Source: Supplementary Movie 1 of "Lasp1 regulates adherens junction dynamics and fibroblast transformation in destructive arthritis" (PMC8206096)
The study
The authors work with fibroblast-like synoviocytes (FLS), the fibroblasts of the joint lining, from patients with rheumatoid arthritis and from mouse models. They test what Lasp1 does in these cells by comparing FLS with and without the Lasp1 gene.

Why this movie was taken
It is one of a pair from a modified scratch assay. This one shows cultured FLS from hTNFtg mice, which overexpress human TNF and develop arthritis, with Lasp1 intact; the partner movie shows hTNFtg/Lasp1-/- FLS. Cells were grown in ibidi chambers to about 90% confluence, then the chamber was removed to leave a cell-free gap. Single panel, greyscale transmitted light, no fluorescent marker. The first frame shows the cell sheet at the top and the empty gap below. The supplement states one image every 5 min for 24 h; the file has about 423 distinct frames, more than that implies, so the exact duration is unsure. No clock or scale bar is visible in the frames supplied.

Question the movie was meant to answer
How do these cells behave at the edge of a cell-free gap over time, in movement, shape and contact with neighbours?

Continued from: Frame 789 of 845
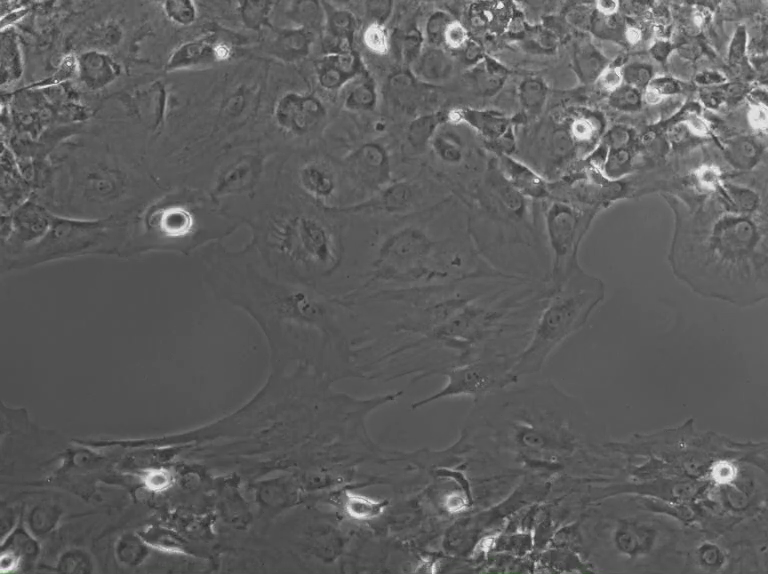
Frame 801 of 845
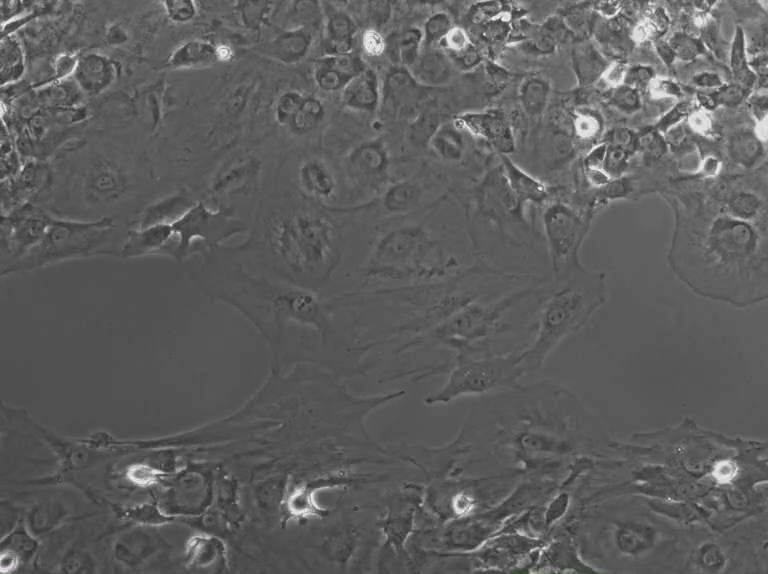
The granular border cell has divided, resolving what its rounding left uncertain. The bright sphere became oval along the margin, then quickly split into two touching bodies that flattened and separated, both now angular and dark with bright, ruffled edges. That sequence strongly supports mitosis, although chromosomes are not resolved. The daughters are probably re-forming the adhesions released at rounding, and they spread along and into the sheet, so division adds a cell to the border without moving it: the adjacent edge hardly changes, as if other spread cells and their edge tension support it.

The tip cell pulled its tapered process farther back into a blunter, broader end, while the bridge's opposing point stayed put. This supports separate anchorage of the two sides, and the smaller bay remains open. The small hole pinched off beside the dividing cell narrowed to an outlined oval without closing, so sealing a gap off and filling it are again separate steps.

Across the gap, the bright cell crawled farther sideways within its own sheet, still motile but not contributing to closure.

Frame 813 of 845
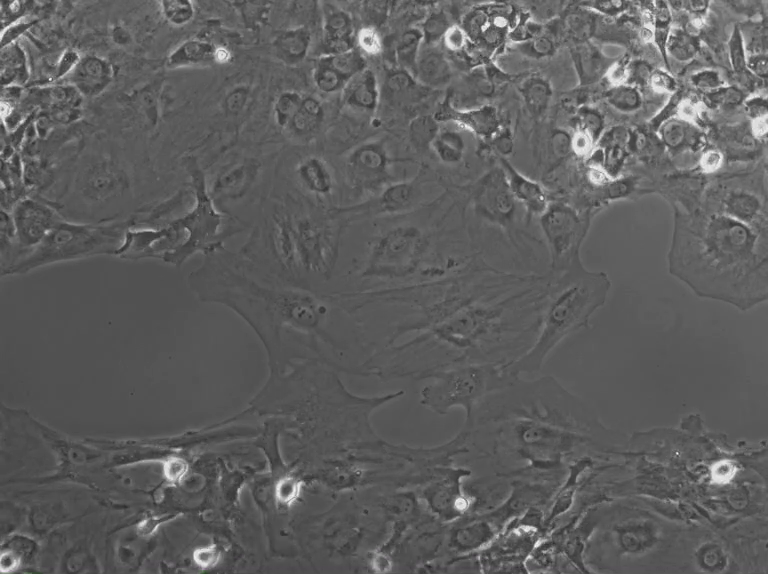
The daughters of the granular cell are polarising along the sheet and back into it, so division still adds little forward movement. After separating while linked by a narrow connection, one stretched along the margin. The other first spread several arms, then drew its body toward the margin while keeping a long process pointing inward. Short points now touch the adjoining arc, whose apex barely moved, so these arms are probably testing adhesion more than driving closure.

The tip cell is partly reversing its withdrawal. Its nucleus shifted back toward the bridge, and its retracted end became a broad, ruffled front, consistent with renewed Rac- and Arp2/3-driven protrusion. It has not rejoined the bridge's opposing point, and the smaller bay remains open.

Across the gap, a bright cell shortened its sideways process and rounded, then late in the interval appears to have extended a widening process toward the bridge's base. Its body did not follow, so this is so far reorientation of protrusion, not clear migration.

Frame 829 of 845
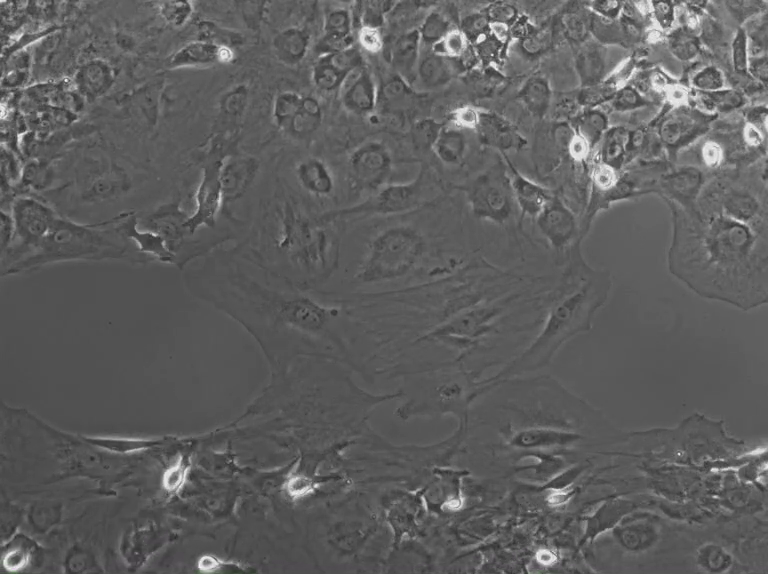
The tip cell has turned its renewed ruffling into net spreading: its front extends back toward the bridge's opposing point and ends in a small hook beside it, nearly closing the mouth of the smaller bay. Its nucleus hardly moved, so protrusion rather than body migration did this; whether the two sides have rejoined is unresolved.

The granular cell's daughters have gone separate ways. After touching again, one slimmed along its inward process, while the other compacted near the large arc, whose apex stayed put. Beside the opposite arc, a cell flattened and a dark, ruffled process ran down to the margin, then shrank back as the cell became a bright sphere. Brief probing thus left both arcs in place, consistent with firmly anchored, taut edges.

Across the gap, the bright cell withdrew its process from the bridge's base and extended sideways, so that reorientation was temporary. Nearby, the far-side cell behind the broad lamella narrowed its body parallel to the margin without losing the lamella, probably contracting over adhesions that still hold.

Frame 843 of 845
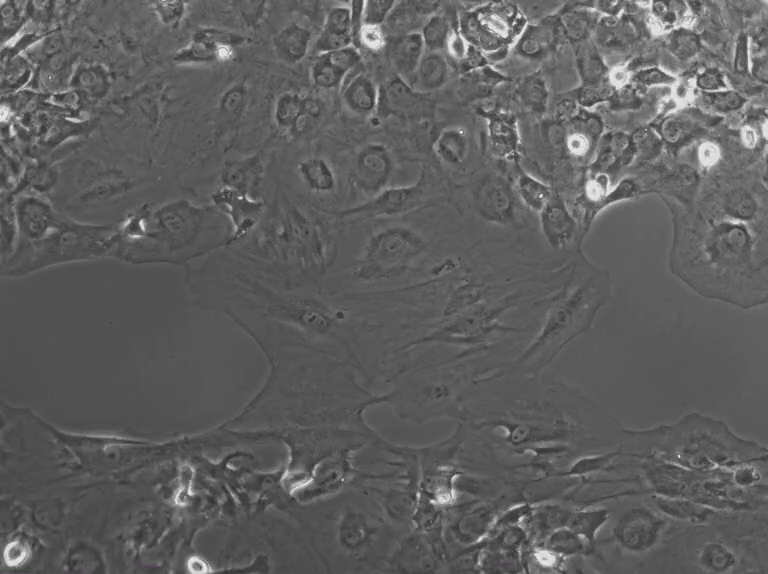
The tip cell and the bridge have probably rejoined, so the smaller bay is now an enclosed hole. The hook and slit at its mouth have given way to one smooth rim. Since the nucleus shifted only slightly toward the bridge, lamellar spreading did most of this; a true junction or overlap cannot be distinguished. The bay itself hardly shrank, so sealing its mouth and filling it are separate steps.

Near the end of the recording, both large arcs persist. Beside one, a granular daughter repeatedly spread and narrowed, then compacted deeper in the sheet, while its sister rounded at the margin. Beside the other, the bright cell briefly spread, rounded again and now carries a bright-edged loop, perhaps a large bleb or a second body; division is unproven. Across the gap, the narrowed cell shortened and moved toward the bay.

With Lasp1 intact, these FLS advance mostly attached, with changing leaders and reversible contacts, but closure stays incomplete; Lasp1's role needs the partner movie.

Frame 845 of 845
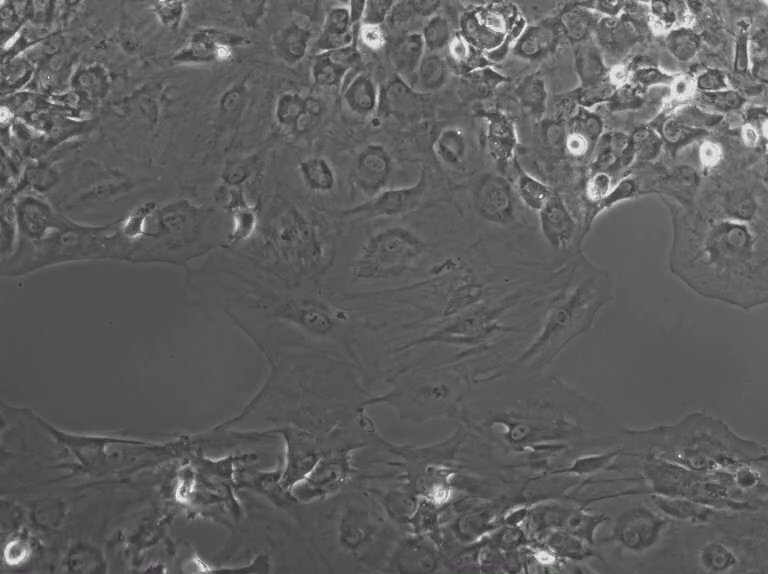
The cells keep remodelling to the last image, but over this single recorded step they close almost no further gap. At the rejoined mouth of the smaller bay, the smooth rim now carries a small dark-edged loop and has crept slightly inward. This is probably a ruffle or folded lamella, so the contact is still active rather than a settled junction, and the bay stays open.

The granular daughter farther back withdrew its arms and compacted into a bright-edged body nearer the margin, while its sister became a smooth oval with granular material beside it. Both probably reflect contraction as adhesions release; neither shows division. Beside the opposite arc, the bright cell keeps its loop, now a little larger and enclosing dark, granular content while the main body dims. It has stayed for seven images in a row, longer than a single bleb usually lasts, so a second body pressed against the cell is more likely, though division is unproven.

Both large arcs held still throughout. The spread cells along them thus support stable edges while smaller cells nearby change shape within one step, and the gap remains incompletely closed.

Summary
Synovial fibroblasts close a gap by protruding, adhering and contracting while contacts hold neighbours together. Times are frame numbers; the full recording could span 24 h (as stated) or about 35 h (423 images at 5 min). At frame 1 border cells lay along a straight, chamber-moulded margin. They protruded by frame 27 and the first body moved forward by frame 55. Separate leaders then emerged (frames 161-267), and by frame 373 one drew a column of spread followers behind it. That leader divided before frame 479 while the column held its place, and the front then widened, with leadership passing between cells. Cells from the opposite sheet entered by frame 267. A fine process reached them by frame 687 and widened into a bridge by frame 709. The bridge persisted after its builder withdrew, and its cells sealed off a small bay by frame 843. At frame 845 that bay and two larger spaces remained open; the cell-free area had fallen from about 78% of the field to about 13%. Actin-driven protrusion, adhesion and tension are inferred from shape.

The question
The movie clearly shows that these Lasp1-intact cells advance unevenly and mostly attached, behind changing leaders (frames 161, 373, 579). Border cells go from lying along the margin to polarised forms with broad lamellae, then spread widely (frames 55, 267, 709). Contacts are reversible: a far-side cell crawled alone (frame 373) and rejoined its neighbours (frame 479), and the tip cell released the bridge (frame 789), then probably rejoined it (frame 843). In the partner movie without Lasp1, cells also advance as attached groups with broad lamellae and concave arcs between them, so these forms do not require Lasp1. What differs is progress: its sheets never meet, and about 43% of the field is still open at frame 843, from about 85% at the start. This is one field each, with the far margin out of view at first here, so it fits slower closure without Lasp1 but cannot establish a rate. Transmitted light cannot separate junctions from overlap.

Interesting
1. A leader divided, yet its column did not recoil (frames 373-479). Followers may bear the load, so leadership may depend on position. Division is strongly supported; load sharing is a guess. Traction-force microscopy with a histone reporter, or laser ablation of leaders, would test it.

2. One far-side cell lost a long process twice. A trailing process snapped and its tip shrank to a bead (frames 401-423). The cell then grew a new process whose foot advanced on its own, broke away by frame 491, kept reshaping for about 25 images and became a bead by frame 547. Adhesion probably outlasted the connecting process both times, leaving a fragment with limited motility. I am fairly sure of both tears, less sure that the foot lacked a nucleus. Nuclear, membrane and paxillin labels, with myosin inhibition, would test this.

3. One concave arc hardly advanced from frame 373 to the end, while neighbouring cells crossed the gap. The other was partly filled before frame 709, then its apex was pinched off as a small closed hole by frame 789, so my "persistent" applies mainly to its later margin. In epithelial gaps, convex edges crawl by lamellipodia and concave edges move by purse-string contraction (PMC12527913); a contractile actin cable between firm adhesions could similarly restrain these fibroblast edges. The slow edge is clear; its cause is a guess. Actin and myosin imaging with laser cutting would reveal tension.

